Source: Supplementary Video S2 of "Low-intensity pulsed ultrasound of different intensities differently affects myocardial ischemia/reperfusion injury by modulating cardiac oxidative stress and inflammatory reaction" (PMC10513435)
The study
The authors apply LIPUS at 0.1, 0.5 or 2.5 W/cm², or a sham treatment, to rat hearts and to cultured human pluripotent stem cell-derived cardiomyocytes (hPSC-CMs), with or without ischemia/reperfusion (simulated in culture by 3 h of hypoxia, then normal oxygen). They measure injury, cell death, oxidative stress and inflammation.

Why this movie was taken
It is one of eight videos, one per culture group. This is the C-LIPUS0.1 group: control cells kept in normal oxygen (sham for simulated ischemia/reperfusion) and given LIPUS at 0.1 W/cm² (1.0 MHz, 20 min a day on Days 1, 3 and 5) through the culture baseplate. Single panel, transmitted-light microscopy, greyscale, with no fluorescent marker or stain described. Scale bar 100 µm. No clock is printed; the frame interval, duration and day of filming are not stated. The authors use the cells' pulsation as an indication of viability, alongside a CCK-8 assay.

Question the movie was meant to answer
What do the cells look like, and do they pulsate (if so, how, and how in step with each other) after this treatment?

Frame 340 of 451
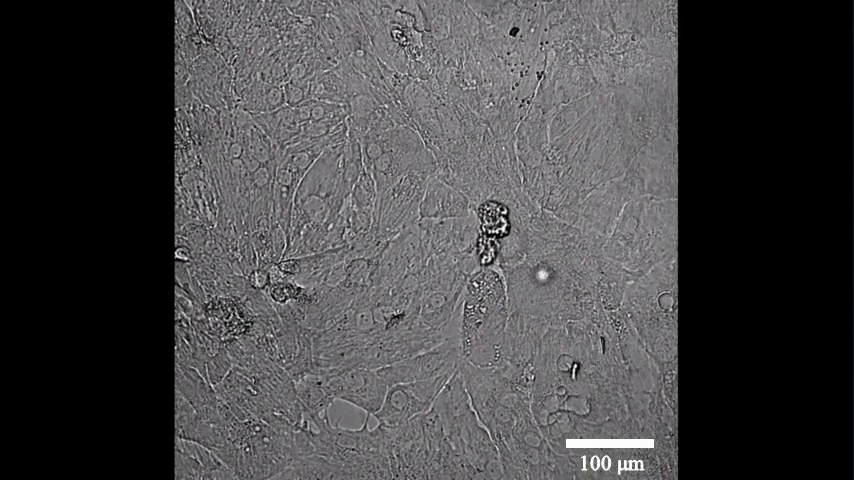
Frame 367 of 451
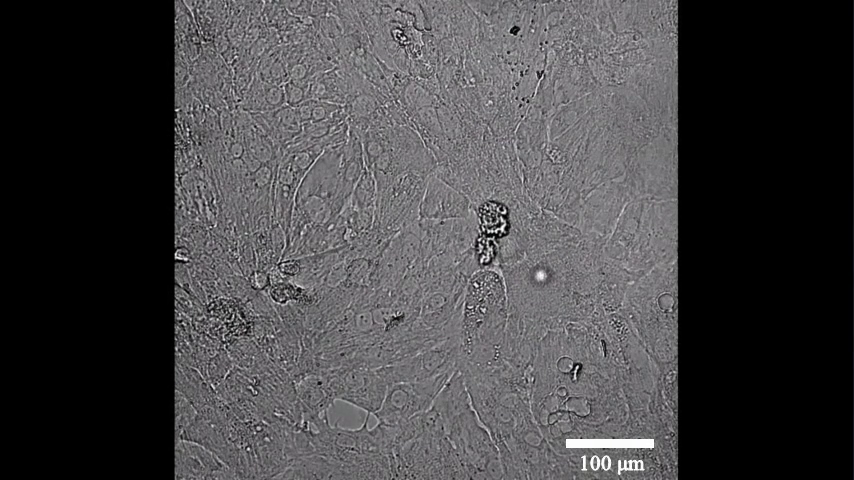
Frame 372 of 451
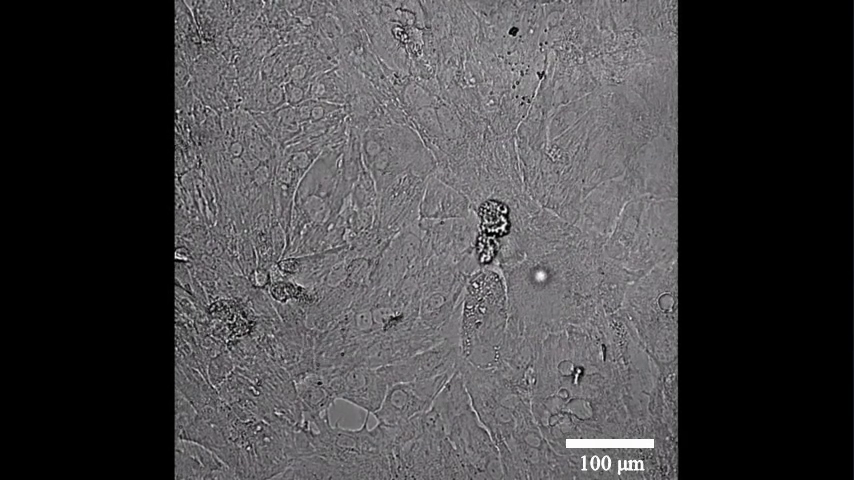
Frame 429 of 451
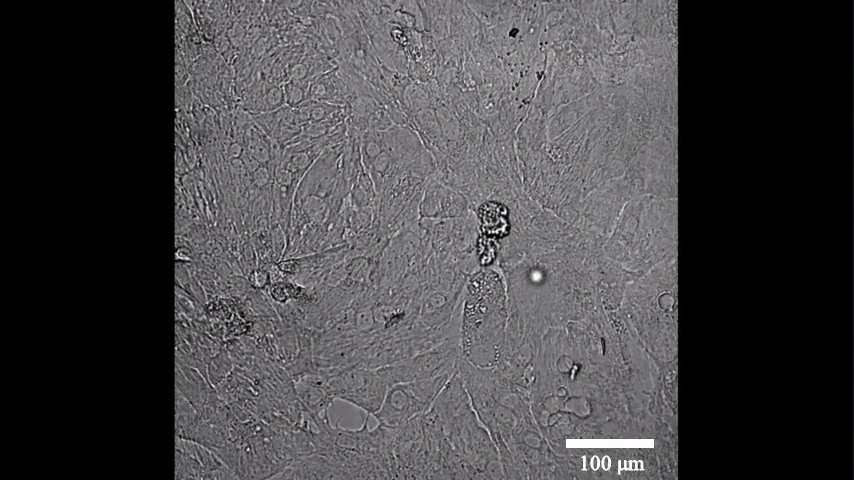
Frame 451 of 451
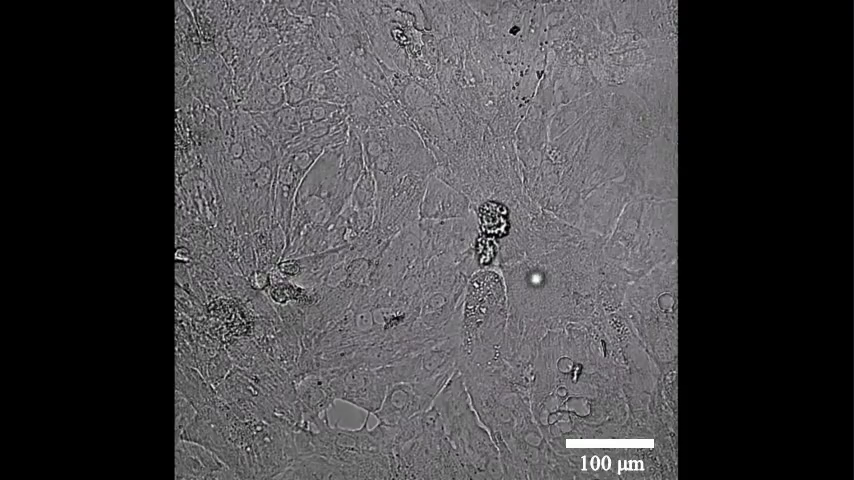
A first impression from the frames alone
One early whole-field beat, then a pause that looks like pacemaker reset. Seen: ten intervals of 33-40 frames (mean about 37) are followed by a beat at 423, only 15 frames after 408, while the left-hand mass and central dead bodies are still settling. No further beat appears in the remaining 28 frames. A beat on the original schedule (441-448) is absent, which fits resetting of the pacemaker rather than an interpolated extra beat. Inference: a triggered afterdepolarisation, a second pacemaker site, re-entry, or one irregular cycle of the usual pacemaker are all possible. It happens once in one field, so no link to ultrasound can be made.

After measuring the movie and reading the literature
One possibly early heartbeat, or a lost half-second
Near the end of one film of beating human heart cells the sheet contracts twice in quick succession, but the film's timeline is uneven and it ends too soon to tell a true early beat from missing footage, or to show a reset of the pacemaker.

The heart-cell sheet contracts as one. Ten intervals of 33-40 displayed frames (mean 37.1) are followed by a contraction at 423, only 15 frames after that at 408: 1 short interval of 11 here, and 0 of 92 in five other movies. It is full-size and involves all 36 tiles. The first reader's count is right; the granular mass and dead bodies were indeed not quite at rest, though most of the sheet had relaxed.

The weak point is time, and the decisive tests cannot be run: there are no camera timestamps and no footage beyond 451. Each movie is redrawn in a rigid 15-frame cycle, with a jump and then a short freeze. Beat spacing suggests that two or three frames vanish at each jump. The 423 contraction appears exactly at a jump. Is it early, or has a rest been lost?

A sphere drifting across the dish is the only independent clock. Between 408 and 423 it moved 1.14 px; the mean is 1.21 and a missing rest predicts about 2.8. Scatter is 0.6 px and one ordinary step reached 2.98, so this favours an unbroken record only 4- to 9-fold. Rest-to-rest drift is ordinary.

Other evidence points the other way. Two contraction patterns seem to alternate beat by beat, and 423 at its peak resembles the one due next, at full strength, although its relaxation does not. The alternation holds at matched refresh phase in sham and 0.5 W/cm2 cultures but not at 2.5 W/cm2; in this movie it is confounded with refresh phase until 423. Such order is expected if only resting footage disappeared. The resting images before and after also differ more than most neighbouring rests. I put a real early beat at about 48% and lost footage at about 44%.

Pacemaker reset cannot be judged. A reset predicts the next beat at 456-463, a compensatory pause at about 482; the movie stops at 451. Twenty-eight quiet frames are fewer than in any ordinary interval. If 423 is real, the absence of a beat at 441-448 argues against simple interpolation, not specifically for reset. The cause is untested, and one event says nothing about ultrasound.

The paper mentions only 'synchronous pulsation' in the passages read; Figure 2 shows stills, and the other figures were not opened. Irregular spontaneous intervals are already described in cardiomyocyte cultures, resetting by stimuli in hiPSC-CM spheroids, and alternans in hiPSC-CM sheets after isoproterenol. At most this is one more possible early beat.

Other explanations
1. Lost footage of about 20-25 frames of rest between 422 and 423, 423 being the next regular beat: about 44%. For: refresh boundary; small losses at each boundary inferred; order and strength of beats kept; empty 441-448 then expected; larger change between rests. Against: sphere drift; no comparable short interval among 92 others.

2. Replay of an earlier beat: under 2%; no matching frames.

3. Stage jolt, focus or brightness jump: under 2%; 423 has the displacement pattern of earlier beats (correlation 0.81-0.93 with 72, 150, 225, 298, 372).

4. Source if real (afterdepolarisation, second focus, re-entry, irregular pacemaker): untested. No focal start is seen at 420-422, but redraws 1-4 frames apart cannot resolve spread. The central tile rises from -0.08 to 0.25 over 419-421. Eight of ten earlier beats show 0.11-0.27 there 14 frames after onset, but 258 and 333, which begin at the same refresh phase as 408, show -0.08 and -0.05, so a local start there is not fully excluded.

5. An ultrasound effect: no evidence; one event in one field.

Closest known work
Nearest opened: PMC9541716 (in part): undrugged murine cardiomyocyte cultures show irregular interbeat intervals with occasional runs of short ones, and the origin of excitation shifts often. Same: spontaneous short intervals in a sheet. Differs: mouse, electrodes, 15-min recordings. Left as new: only one more possible example, in a human sheet.

PMC12900431 (in part): phase-response curves of beating hiPSC-CM spheroids; one stimulus changes the timing of following beats. Differs: imposed optogenetic stimuli, voltage recording, complete following cycles.

PMC11666346 (in part): alternating strong and weak beats in hiPSC-CM sheets after isoproterenol. Differs: here no drug is described and the spatial pattern alternates.

PMC8346174 (in part): delayed afterdepolarisations and beat-rate variability in LMNA-mutant iPSC-CMs. PMC8802108 (in part): more rhythm irregularities in hPSC-CMs with aminophylline, counted as long intervals. PMC6773847 (searched words met only its references; abstract): beat-rate variability of hESC/hiPSC-CMs.

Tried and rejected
Replay of earlier frames: none match. A constant loss at every boundary: cannot equalise the last interval. Beat starting at 450-451: no contraction pattern. Slow-pixel clock from resting images: failed on ordinary intervals, discarded. Dark crystal as clock: moves with contraction, uninformative.

Alternation as a refresh-phase effect: at matched phase, beats of different parity differ more than beats of the same parity in S1 (151 vs 100) and S3 (284 vs 139); permutation p 0.0007 and 0.0003. S4 shows none (43 vs 43). In the main movie (271 vs 107, p 0.002) all three phase-matched different-parity pairs involve 423 itself, so before 423 pattern and refresh phase are confounded there. S5 and S6 not obtained: the script stopped. 423 is nearer the second pattern at its peak (differences 141-206 from five such beats, 233-295 from six of the other), but displacement correlations overlap slightly (0.81-0.93 vs 0.73-0.82), and its relaxing frames 430-432 are not nearer the second pattern (432: 158-174 from five first-pattern beats, 208-327 from second-pattern beats), perhaps because those beats lose that stage at a jump. In a check the S3 flow calculation ran out of time; only its main-movie part is used. First tile-tracking script failed.

